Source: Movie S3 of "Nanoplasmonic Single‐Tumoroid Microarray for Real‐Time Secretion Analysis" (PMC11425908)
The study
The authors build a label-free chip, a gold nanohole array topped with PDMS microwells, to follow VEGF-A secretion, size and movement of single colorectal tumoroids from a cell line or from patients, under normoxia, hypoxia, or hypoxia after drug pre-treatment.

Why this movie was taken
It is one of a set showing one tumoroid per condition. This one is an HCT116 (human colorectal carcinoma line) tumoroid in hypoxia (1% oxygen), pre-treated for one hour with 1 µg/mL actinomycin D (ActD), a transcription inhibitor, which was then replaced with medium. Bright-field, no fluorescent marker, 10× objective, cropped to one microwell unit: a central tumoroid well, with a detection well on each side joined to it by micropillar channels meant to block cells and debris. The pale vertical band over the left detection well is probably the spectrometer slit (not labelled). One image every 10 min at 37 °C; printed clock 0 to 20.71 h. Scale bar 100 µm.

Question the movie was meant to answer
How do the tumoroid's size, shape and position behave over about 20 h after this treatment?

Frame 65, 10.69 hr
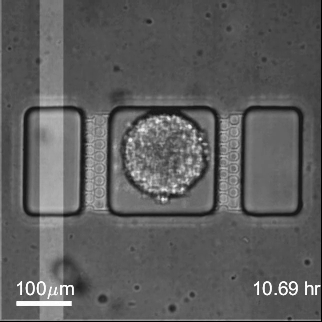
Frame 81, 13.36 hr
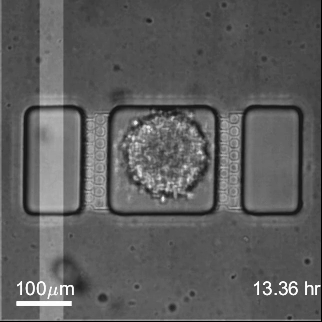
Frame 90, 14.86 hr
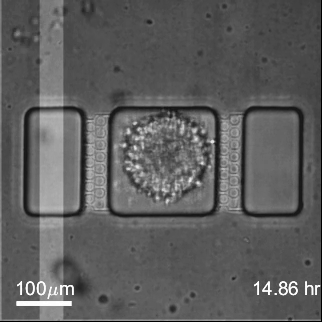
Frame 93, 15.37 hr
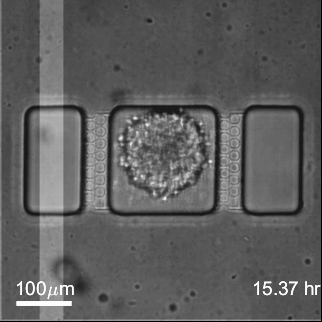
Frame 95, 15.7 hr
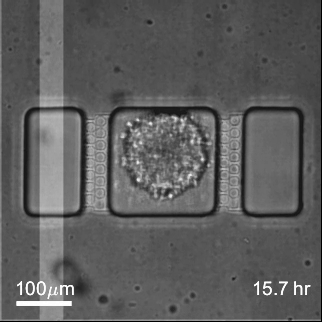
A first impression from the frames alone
Late, nearly synchronous failure of the surface layer after about 12 h of slow change. Seen: the rim is mostly smooth until about 12 h, apart from the right margin and a lower clump. It then breaks into cell-sized or smaller bumps around most of the circumference within about 1.5 h. Known: short-lived survival proteins such as MCL-1 fall within hours of transcription block, so their loss alone should act earlier. Inference: a slower step sets the time, such as p53 build-up, decay of a longer-lived survival or adhesion protein, or a threshold crossed by many cells together. Neighbour-to-neighbour spread of death or loss of tension is also possible, because the change moves from one side around the rim. The step looks abrupt, but ten-minute sampling in one focal plane cannot separate a travelling front from independent cells with similar delays.

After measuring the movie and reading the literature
Drug-treated tumoroid surface crumbles after half a day
In one ball of colon cancer cells filmed after a one-hour dose of a drug that blocks gene reading, the surface stays mostly smooth for about ten hours and then breaks into bumps, patch by patch over several hours; why it does so was not tested.

One HCT116 tumoroid was followed for 20.7 h in hypoxia after a one-hour actinomycin D pulse. No second movie of this condition exists, there is no death marker and there is one focal plane, so repetition, cause and mechanism are untested.

What is seen: the rim is fairly smooth for about ten hours and then breaks up. Roughness just outside the traced rim holds at 10-13 grey levels per hourly bin, climbs from 10 h and reaches 21-23 at 13-14 h. Well walls and specks keep their sharpness over frames 70-84, and blurring or sharpening leaves the step.

The first reader's timing is too tight. The fitted 10-90% rise is 3.8 h, centred on 11.65 h; a model-free crossing gives 7.2 to 13.3 h. Of 20 scorable sectors, 10 change between 12.0 and 13.5 h; the rest spread mostly from 9.8 to 16.5 h. Frames 73-81 catch the fastest part. Neighbouring patches are alike in timing (p=0.001), but no origin orders them as a front (p=0.27). Locally clustered, staggered failure fits best.

Two of two untreated HCT116 movies grow and keep a continuous rim, although the hypoxic one has a small step and the normoxic one is rough from attached debris throughout. None of three drug-treated patient movies shows lasting break-up; two show brief rises.

Delayed loosening and probable death of outer cells is the likeliest reading. It is known in kind: heated HCT116 spheroids loosen, shed dead cells and grow in diameter while viability falls (PMC6997397). What is left as new is the hour-scale, sector-by-sector timing after this drug pulse, in one tumoroid.

I found no description of the break-up in the paper's text, though Fig. S9, not viewable here, may picture it. Fig. 6 plots a size dip and later rise for this condition. I first thought loosening could explain that rise; the outer area of this tumoroid does not support it, falling to 0.94 and ending at 0.95. Fig. 5 plots a late sensor rise that the authors assign to inner cells, while Fig. 3e's Luminex VEGF-A is low for the same treatment, at a collection time I did not find. Material from breaking cells might feed the sensor signal; this rests on timing alone and needs each well's sensor trace, a death dye and an antibody-free sensor.

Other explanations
1. Loss of adhesion or blebbing in living cells: about 15%. For: bright-field shows no viability. Against: coarse grain and no recovery by 20.7 h, which is weak evidence.
2. Travelling front from one site: about 7%. For: neighbour similarity p=0.001. Against: no ordering from the bottom (p=0.45) or any origin (p=0.27); lower left beside the early bottom is last.
3. Ageing or hypoxia on chip without the drug: about 6%. For: small S2 step, S1 floor debris. Against: 2 of 2 untreated HCT116 movies keep a continuous rim and grow.
4. Synchronous threshold within 1.5 h: about 4%. For: 10 of 20 sectors within 12.0-13.5 h. Against: 3.8-6.1 h global rise and over 6 h sector spread.
5. Optical artefact: about 3%. Against: stable wall and speck sharpness, blur and sharpening tests. For: tumoroid tilt cannot be ruled out from one plane.

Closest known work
Nearest, opened: PMC6997397, HCT116 spheroids after heat or radiation with propidium iodide time-lapse. Same: heated spheroids become granular and loosen, shed a corona of dead cells, and grow in diameter while viability falls; irradiated ones shed dead outer cells. Differs: heat and radiation, days. Left as new: the hour-scale, sector-by-sector rim timing after a one-hour ActD pulse in hypoxia, in one tumoroid.
PMC11416401: opened by word search only, no match for HCT116; abstract: ActD + nutlin-3a activates p53 and sensitises to FASLG; differs in drugs and 45 h exposure.
Abstract only, not opened: PMC2010392 (EMT6 spheroids, 1 h drug exposures including ActD, growth delay and clonogenic survival); PMC3996664 (ActD, MDM2 and p53); PMC8618951 (actinomycin V apoptosis in colorectal cells).

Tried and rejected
Size-rebound-by-loosening idea: tested on the outer area and dropped for this movie (the highest threshold failed on S2). Single-origin front: failed. Two threshold segmentations leaked into floor and walls; one failed script. First roughness measure replaced by band RMS; raw edge deviation did not separate conditions. Tracer fails after about frame 115 in S3. Absolute roughness is not specific (S1 15-21). Traces on lobed patient tumoroids are imperfect. Fig. S9 could not be opened. Eight literature searches returned no ActD rim-timing study among the titles and openings shown.

